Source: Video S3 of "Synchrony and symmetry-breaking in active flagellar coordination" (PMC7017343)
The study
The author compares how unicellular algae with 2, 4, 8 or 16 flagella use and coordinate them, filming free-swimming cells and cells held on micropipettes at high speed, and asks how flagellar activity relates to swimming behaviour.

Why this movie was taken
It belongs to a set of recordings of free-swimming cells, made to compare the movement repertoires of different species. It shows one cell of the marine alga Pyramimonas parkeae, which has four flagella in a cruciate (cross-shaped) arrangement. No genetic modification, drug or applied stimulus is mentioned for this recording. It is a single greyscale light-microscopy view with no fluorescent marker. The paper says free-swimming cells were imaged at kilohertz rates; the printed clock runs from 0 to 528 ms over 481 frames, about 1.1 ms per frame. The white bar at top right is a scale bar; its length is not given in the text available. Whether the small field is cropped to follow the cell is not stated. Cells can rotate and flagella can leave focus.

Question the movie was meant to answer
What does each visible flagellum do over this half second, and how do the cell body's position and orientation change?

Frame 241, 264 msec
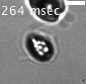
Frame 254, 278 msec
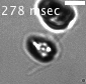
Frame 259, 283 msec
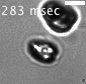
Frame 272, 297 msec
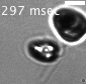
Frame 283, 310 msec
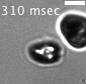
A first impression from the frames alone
The beat lengthens, then one stroke collapses in amplitude while the rhythm roughly continues. Seen: as the neighbour draws alongside, intervals lengthen from about 14 to 16-17 and then about 20 ms. At 308-315 ms one swing turns the body only about 4 degrees, while a thin strand stays close to the flank. The next full strand is out by 330 ms and the 13-14 ms pace returns. Inference: stroke amplitude and oscillator timing may be separately affected, through mechanical hindrance, hydrodynamic load or a brief excitability or calcium change. Only one encounter is seen, so chance remains possible.

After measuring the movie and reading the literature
One flagellar stroke collapses beside a passing cell
In one filmed encounter, a small alga swimming with a single beating flagellum slowed its beat and made one tiny stroke (1 of 36) while another cell passed its front end, then recovered almost one beat late; whether the neighbour caused it cannot be told from this film.

First, the limits. This is one cell and one encounter. The tests that would show cause, many encounters and isolated cells beating with one flagellum, could not be run with the movies opened. The nearest control available shows beats lengthening without a neighbour.

What is seen is clear. The cell swims with one working flagellum. Each stroke starts as a loop at the front, sweeps one flank and swings the body. Outside the encounter the swing averages 26 degrees, never less than 13.8, every 14.1 ± 0.9 ms. As a second cell passes the front end, intervals stretch to 16.5 and about 20 ms, and then one stroke, 1 of 36, turns the body only 3.4 degrees. The flagellum itself shows why: in the outer zone that 8 of 9 beats around the encounter reach strongly, the weak stroke leaves no signal, while close to the flank it does. It was a truncated stroke that hugged the body. Full strokes return by frame 300 and the usual pace by 313.

One part of the first reading fails. Timed from the flagellum, the weak stroke is late too, and about 0.86 of a cycle was lost across the encounter. Amplitude and timing changed together, so the movie gives no support to separate control of the two.

The cause is open. The neighbour's position near the front end, and the encounter containing the slowest run of beats in the film, favour a disturbance. Against it, the beat nearest the closest approach is normal, the weak one comes about 10 ms later, a normal loop forms while the neighbour is still close, and an earlier 17.6 ms interval has no neighbour body in view. A single odd beat would fall among the three closest-gap beats about 8% of the time by chance. In the held P. parkeae movie, intervals grow from about 16 to 27 ms, the flagellum rests along the flank, and it stops spontaneously. An aborted stop that coincided with the passage is almost as likely.

The paper plots this cell's track in Figure 2f without marking the neighbour or the stall. It does show P. parkeae responding to pipette contact and recovering within a few beats. The nearest result elsewhere is that collisions between octoflagellates can trigger shocks with about 10 ms delay. What remains new is a description: one stroke lost, in one cell, during one natural passage.

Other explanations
1. Spontaneous intermittency or an aborted stop (about 43%). For: in SV6 a held P. parkeae flagellum with no neighbour goes from 15.5-17.8 ms to about 20, 18 and 27 ms, rests along the flank, makes a final curled stroke and stops (2.2 ms sampling). The paper describes intermittent beating in this species. Against: no other collapse in this movie; SV6's last stroke is still a clear lateral stroke, and there the flagellum stopped whereas here it recovered.

2. Full-size stroke out of plane (about 6%). For: this is a 2D view and flagella leave focus. Against: rotation and translation both nearly vanish and a strand is visible in plane close to the flank.

3. Body jammed by the neighbour while the flagellum beats fully (about 3%). Against: the flagellum makes no loop or wide sweep.

4. Tracking or frame artefact (<1%). Against: same at three thresholds, no repeated frames, visible by eye.

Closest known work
Nearest: PMC7616082 (opened by passages): octoflagellate cell-cell collisions; contact with one flagellum can trigger a shock, with delay of order 10 ms and a force threshold. Same: two algae meet and a response follows in about 10 ms. Differs: there a resting cell is activated in all flagella; here an active flagellum is weakened for one stroke, contact is not shown and cause is untested.

PMC7017343 (source, opened): in P. parkeae, pipette capture starts beating or causes a shock with recovery in a few beats; intermittency. Differs: pipette, not another cell.

PMC7616081 (opened): fluid pulses disturb Chlamydomonas waveform and frequency, then recover over about 20 beats; per-beat area and period are correlated. Differs: held cell, slower recovery.

PMC3973360 (opened): spontaneous slips with attenuated beating; there frequency rises, here the beat slows.

Left as new: only a description of one single-stroke collapse in one single-flagellum P. parkeae cell during a natural passage.

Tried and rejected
First tracker lost part of the cell at frames 324-373; replaced. 'Rhythm continues' tested by baseline phase and by strand timing: rejected. Separate control of amplitude and timing: not supported, since both changed. Out-of-plane and jammed-body readings tested with body-frame sheets, kymographs and strand scores: not favoured. A random-placement probability for the long intervals (0.002) was not used, because the window was chosen afterwards and neighbouring intervals are not independent. Anterior-window flagellar energy is contaminated by the neighbour's halo late in the encounter and was not used. SV2 (5.5 ms per frame) and SV1 and SV7 (about 11 ms per frame) are too coarse for this beat-by-beat test.

